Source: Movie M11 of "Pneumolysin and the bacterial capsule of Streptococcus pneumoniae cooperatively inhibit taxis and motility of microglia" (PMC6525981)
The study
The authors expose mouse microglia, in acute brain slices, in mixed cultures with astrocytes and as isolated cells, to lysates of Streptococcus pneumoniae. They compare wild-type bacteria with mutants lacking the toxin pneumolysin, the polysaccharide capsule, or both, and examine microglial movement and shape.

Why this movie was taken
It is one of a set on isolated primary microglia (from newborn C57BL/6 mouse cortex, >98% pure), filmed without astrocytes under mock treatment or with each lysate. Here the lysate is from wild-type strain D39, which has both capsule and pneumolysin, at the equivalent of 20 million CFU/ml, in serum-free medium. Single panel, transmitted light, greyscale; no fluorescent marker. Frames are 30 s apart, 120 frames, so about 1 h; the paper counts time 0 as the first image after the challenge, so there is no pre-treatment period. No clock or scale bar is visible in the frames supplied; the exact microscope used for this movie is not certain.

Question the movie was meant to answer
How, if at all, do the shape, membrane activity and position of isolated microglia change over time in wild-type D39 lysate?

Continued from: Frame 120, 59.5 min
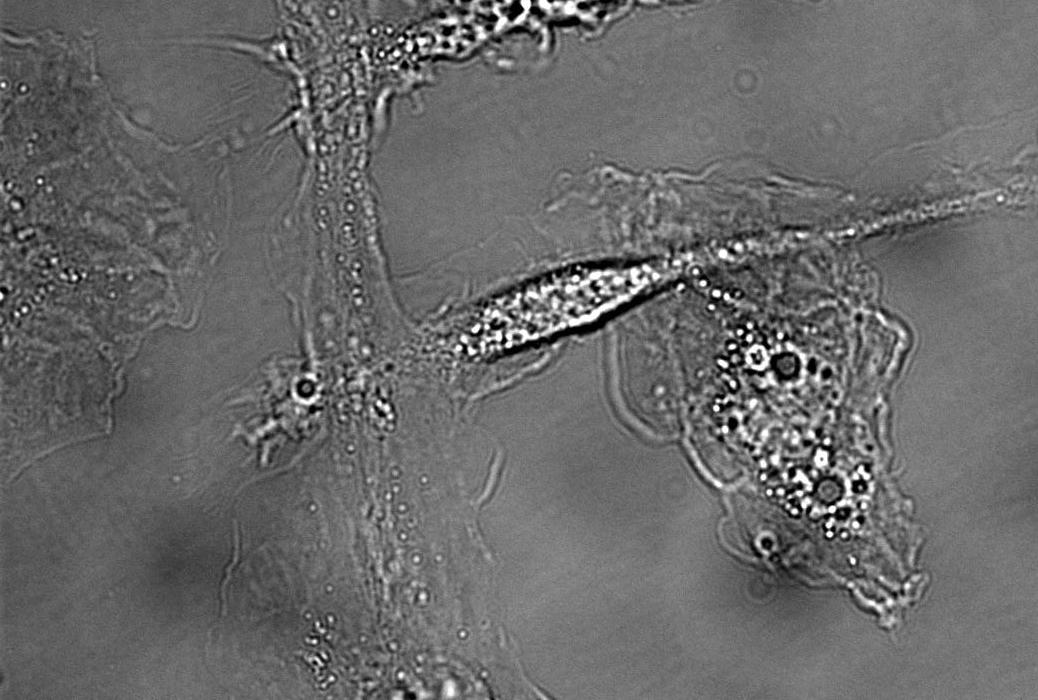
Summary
Microglia continuously remodel their surface: actin polymerisation pushes out sheets and ruffles, while adhesion and myosin tension decide whether these hold, withdraw or close on fluid. In D39 lysate, the cells redistributed their protrusions for an hour while their bodies stayed largely in place. The amoeboid cell contracted into a refractile mass from 0.5 min, peaking at 1.5–2.0 min, but had relaxed by 5.5 min and spread thin sheets on both flanks by 6.5 min. Broad, folded lamellipodia lined several cells by 21 min, withdrew partly by 31 min and re-formed by 41 min. Ruffles of the amoeboid cell closed into small vacuoles at 22.5 min and into two large ones at 35.5–37.5 min. These moved inward; one shrank, and both remained at 59.5 min. Other loops rounded up but dissolved.

The spindle cell gained a veil from about 5 min. The kymograph adds that its body bowed sideways until about 45 min, then returned and narrowed from about 47 min, so its contraction began before the 52 min note. Ruffling continued at the end, without visible lysis.

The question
The movie answers this partly. It shows that shape and membrane activity change repeatedly over minutes, whereas position barely changes. Lamellipodia and ruffles expand, fold and withdraw (1, 21 and 41 min), and activity persists at 59.5 min. Some ruffles become internal vacuoles (22.5 and 35.5–37.5 min). The spindle body compacts late (kymograph; 59.5 min) and the upper cell thickens and fills with dark vacuoles, but neither visibly lyses. Nuclear regions shift only slightly, so there is shape change without clear migration.

The movie cannot say whether D39 lysate, its pneumolysin or its capsule causes any of this: it has no pre-treatment period and few cells are in view. In the companion movies, mock-treated microglia also ruffle for the whole hour, with no comparable large, ringed vacuoles evident. Large vacuoles do form with lysate lacking both pneumolysin and capsule, so pneumolysin is not required for them.

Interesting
1. The amoeboid cell's vacuoles arise from ruffles that curl, close, detach and move inward, so I am fairly confident they are macropinosomes rather than swollen endosomes. The upper cell's dark vacuoles enlarge from 21 min without a visible origin, so endosomal swelling remains possible there. In glial cultures, D39 lysate raises endocytosis in a pneumolysin-dependent way (PMC9418233), but that assay need not report these large vacuoles. Fluorescent dextran, LysoTracker, a galectin-3 damage reporter and EIPA, with mock and mutant lysates, would help.

2. The spindle cell replaced many of its side filopodia (0–1 min) with a broad veil, then compacted its body while keeping the veil (59.5 min). This suggests a shift toward branched actin, then local myosin contraction. In the companion movie with capsule-deficient lysate, which still has pneumolysin, a spindle cell rounds up completely by the end of the hour, trailing thin fibres. Capsule may limit such retraction, but this compares single cells. I am confident of the shape change, not the pathway. Rac and RhoA biosensors, Arp2/3 or ROCK inhibition, and counts over many cells would test it.

3. The amoeboid cell's early contraction reversed within about 4 min. A brief calcium rise, pore repair or simple disturbance during lysate addition could explain it. My confidence in any cause is low, as it is one cell. Calcium imaging from before addition, with mock and pneumolysin-deficient lysates, would help.

